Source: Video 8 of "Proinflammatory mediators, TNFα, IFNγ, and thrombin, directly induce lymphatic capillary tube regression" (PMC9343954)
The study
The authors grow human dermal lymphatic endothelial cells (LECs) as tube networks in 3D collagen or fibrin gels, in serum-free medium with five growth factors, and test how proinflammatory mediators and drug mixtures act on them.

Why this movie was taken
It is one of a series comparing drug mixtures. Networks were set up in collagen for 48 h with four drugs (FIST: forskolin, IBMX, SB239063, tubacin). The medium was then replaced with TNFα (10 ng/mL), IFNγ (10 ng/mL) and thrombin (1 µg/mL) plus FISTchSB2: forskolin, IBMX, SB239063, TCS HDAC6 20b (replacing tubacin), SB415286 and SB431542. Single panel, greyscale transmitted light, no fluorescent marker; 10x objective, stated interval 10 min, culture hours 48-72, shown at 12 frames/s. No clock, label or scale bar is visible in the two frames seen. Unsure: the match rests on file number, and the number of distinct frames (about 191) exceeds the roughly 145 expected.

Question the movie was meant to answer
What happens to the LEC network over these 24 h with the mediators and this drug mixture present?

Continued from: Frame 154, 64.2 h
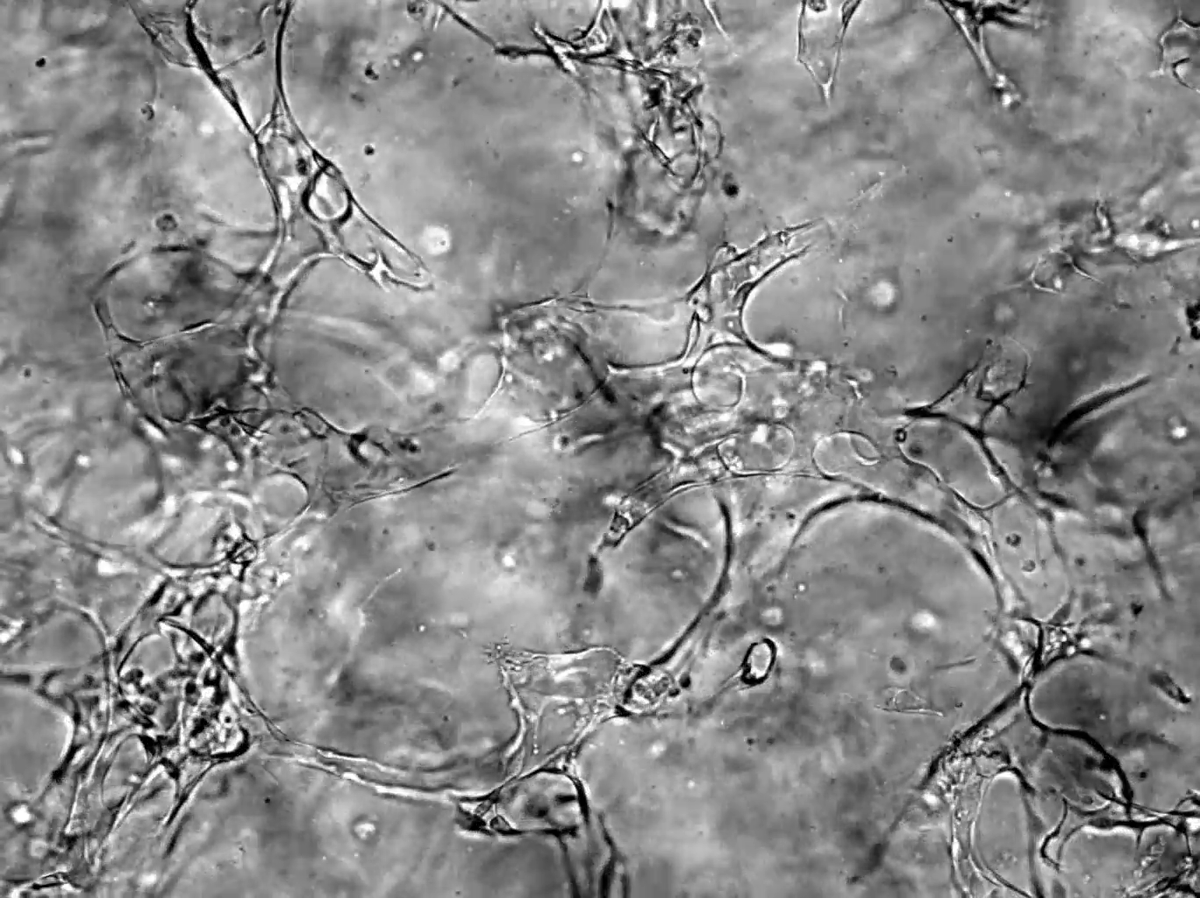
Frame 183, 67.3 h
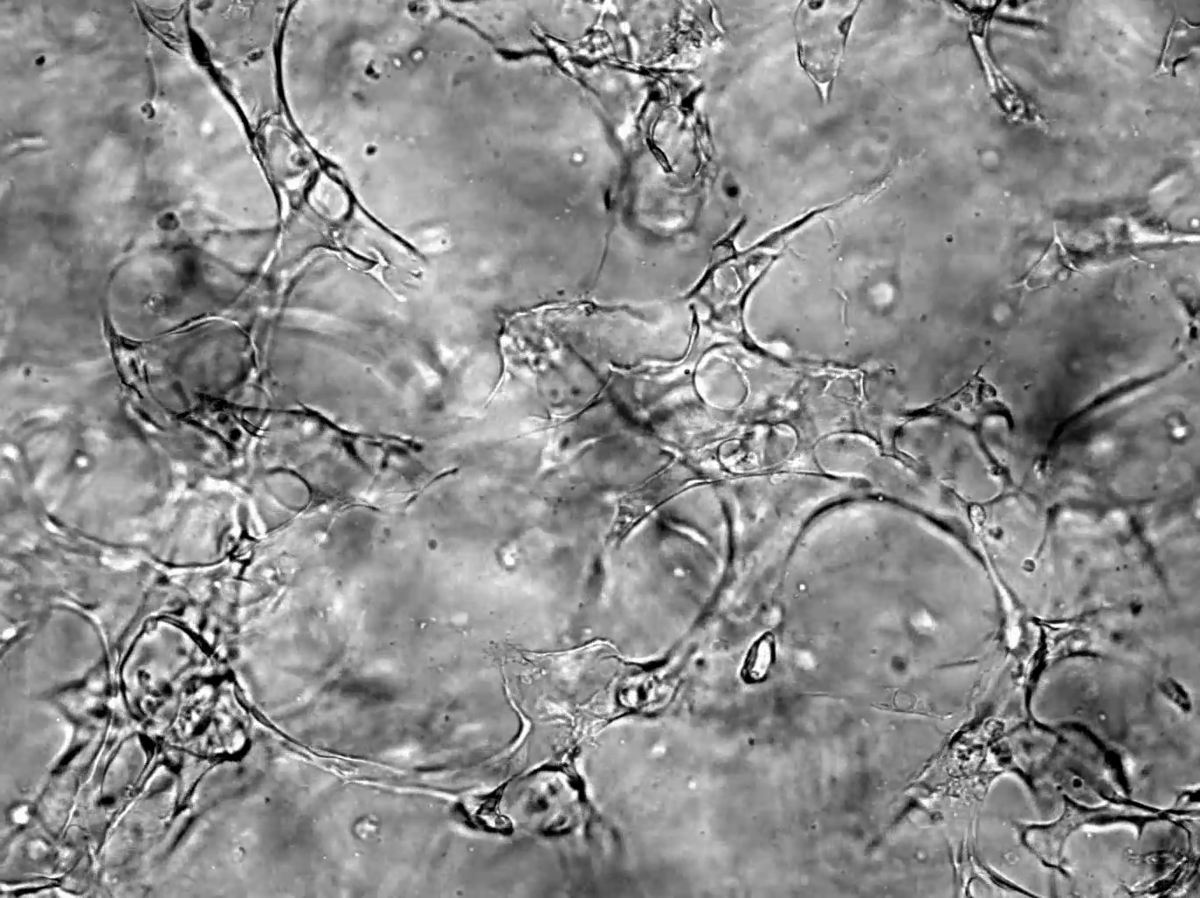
The cells are consolidating into smoother, rounder borders while peripheral strands still turn over. In the lower-left cluster, tangled cords resolve gradually into a curved outline around granular cell bodies, clear by 65.8 h. The lower-left bridge now runs into the left edge of the sheet as one concave arc. Below that, the open-legged cell gathers into a compact loop. Actomyosin tension shared through cell-cell contacts would produce such curves; enclosed lumens are possible but unproven.

Losses are again local. From about 64.5 h, the diagonal cord leaving the lower-right node frays and is drawn into a granular body, compact by 65.1 h. Later the box-shaped process near the right-hand junction folds back, and the outer strand beside the right-hand arc shortens. The isolated oval-bodied cell loses its lower tail but keeps an upper one, so it is probably repolarising.

The long tip above the central junction is sharp again by 65.3 h, so that branch has kept its outgrowth. About 19 h in, the main arcs persist.

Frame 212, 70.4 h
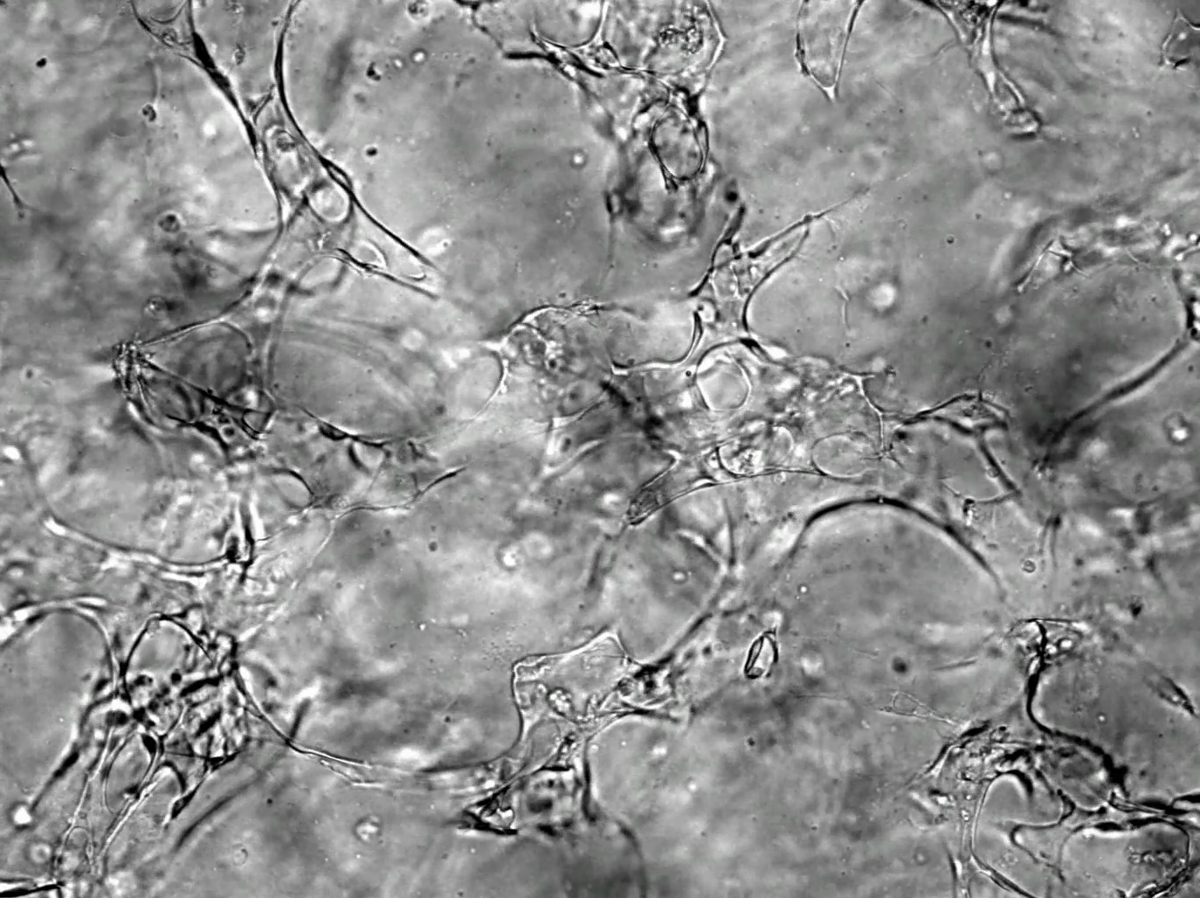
The cells are still making new links, but one main cord now fails. From about 68.4 h, the process of the spiky node left of the central junction reaches the left junction, and by 68.8 h one smooth, concave strand joins them, while the dark process beside it shortens. A fine strand also develops between the left junction's lower cord and the lower-left cluster. Such curves suggest that tips have made contact and now share actomyosin tension. The sheet near the lower central cord trades its spiky corner for a firm edge, and granular material gathers inside, perhaps a cell body moving in.

Against this, the lower end of the cord from the right-hand arc to the lower-right node pulls away between about 68.6 and 69.2 h, leaving a gap that does not close by 70.4 h. The node compacts as if tension had been released, while small bodies beside it stay equally sharp, so defocus is an unlikely explanation. The leftmost arc also disappears as its cell draws into a spiky knot. Losses therefore now reach larger cords, but most of the network remains connected some 22 h in.

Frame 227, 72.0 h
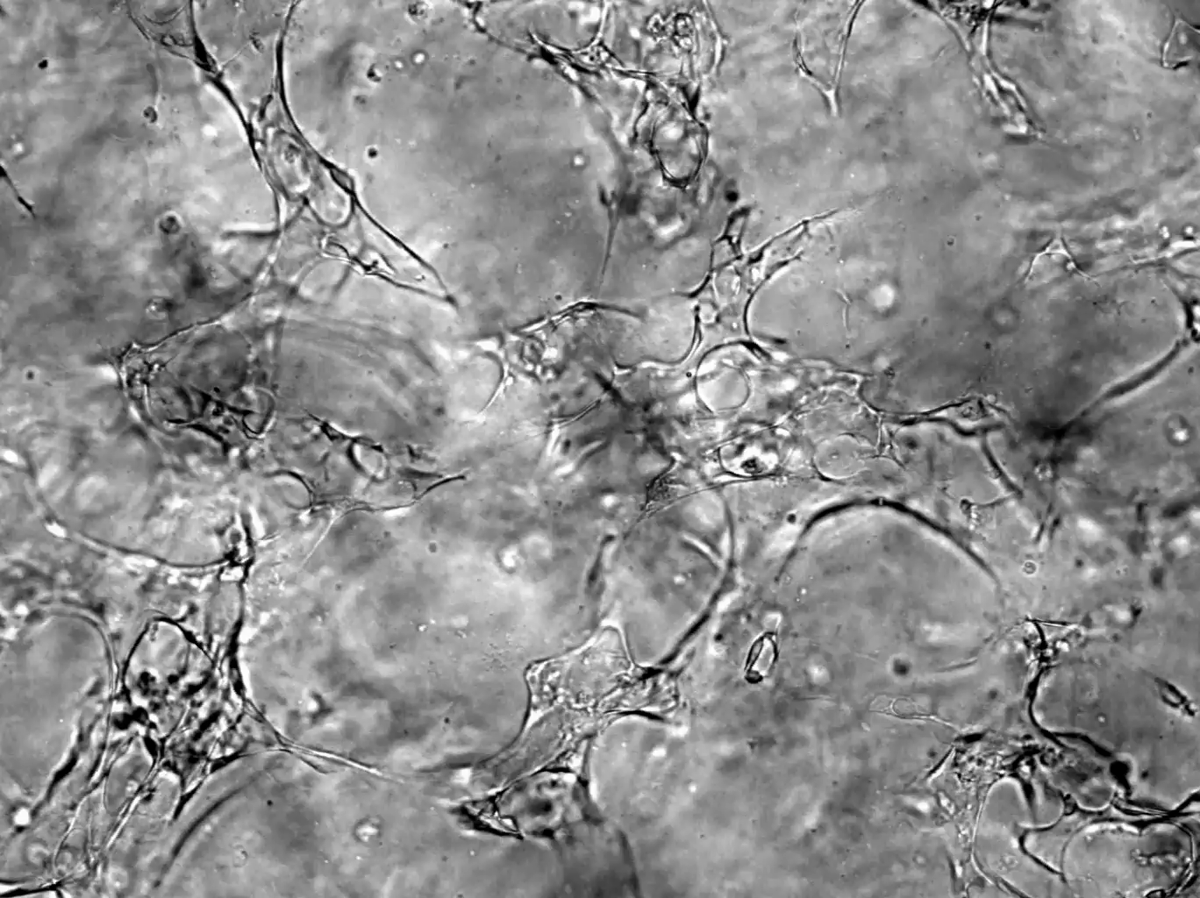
The cells are still trading connections, and two new links from the last interval do not last. The strand from the spiky node toward the left junction is now traceable only as a short, curved stub. The fine strand from the left junction's lower cord also dwindles to a short tail, while a darker vertical cord nearby runs more continuously into the lower-left cluster. Load may be moving onto that thicker route, although focus could contribute.

The sheet near the lower central cord pulls in its left corner and raises a sharper peak toward a process that lengthens from above; contact is not clear. Below the central junction, granular material gathers into a dark, rounded body from about 71.2 h, by compaction or possibly death.

The lower-left bridge is now hard to trace at mid-span, so it may be weakening. Even so, most loops survive to 72 h. With these mediators and drugs present, the network remodelled with local losses rather than collapsing, but crediting the drugs needs the comparison movies.

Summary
Lymphatic endothelial cells hold a network together by balancing actomyosin tension against adhesion to neighbours and collagen, while protrusions make new contacts. This network began largely intact at 48.0 h. By 48.4 h, weak single-cell bridges had snapped and shortened, probably through thrombin and RhoA. From about 49.3 h, blunt stumps spread again, and by 52.0 h cells were lengthening and reinforcing links. A lower-left bridge formed around 53.6 h, persisted at 57.3 h and broadened from about 58 to 61 h, while some fine threads failed elsewhere. Cell groups drew into smoother, concave borders by about 67 h. Late losses reached larger structures: the cord from the right-hand arc to the lower-right node detached by 69.2 h, and the lower-left bridge was hard to follow at mid-span by 72.0 h. The focal plane switched near 55.7, 57.3 and 58.3 h, and briefly near 64 h, so sudden differences at those times are mostly depth, and some losses of fine threads remain uncertain.

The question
With the mediators and this drug mixture present, the network remodels but does not collapse. It retracts early at weak links, partly recovers, then exchanges connections. Comparing 48.0 with 72.0 h shows that many junctions and loops survive, though several links change or disappear. The frames at 48.4 h show retraction, those at 52.0 and 57.3 h show recovery and new connections, and those after 68.6 h show larger losses that leave the outcome beyond 72 h open.

The companion movies suggest that the added drugs matter. With the same mediators and only the original four drugs, the network also retracts early but then thins and is reduced largely to granular clusters between about 61 and 72 h. With the four drugs and no mediators it stays connected. Mixtures adding the GSK-3 inhibitor, with tubacin kept or replaced, keep part of the network but lose many cords. This supports protection by the enlarged mixture, but each condition is one field, there is no signalling marker, no movie has the mediators without drugs, and no single drug can be credited.

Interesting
Retraction is fast, local and partly reversible. Thrombin signalling may fade, or raised cAMP may favour recovery; in HUVEC monolayers thrombin's effect peaks within 10 min and reverses over about an hour with rising cAMP and Rac1 activity (PMC4254100). I am confident of the sequence but not the cause. Thrombin alone, a PAR1 blocker and a RhoA biosensor, with and without the drugs, would separate these.

A small round ring at the central junction is visible from the start to the end and at both focal depths, while nearby processes turn over. It could be a lumen or a collagen pillar enclosed by cells. Its persistence is fairly certain; its identity is not. Confocal sections with VE-cadherin, podocalyxin and labelled collagen would tell.

An isolated cell beside the diagonal cord appears to spread, lengthen by 57.2 h and shorten around an oval, dark-rimmed body, already visible by 56.4 h and still there at 72.0 h. It might be surviving without neighbours, holding a large vacuole or dying slowly. I am moderately sure it is one cell. Nuclear tracking, a caspase reporter and a membrane dye would test this.

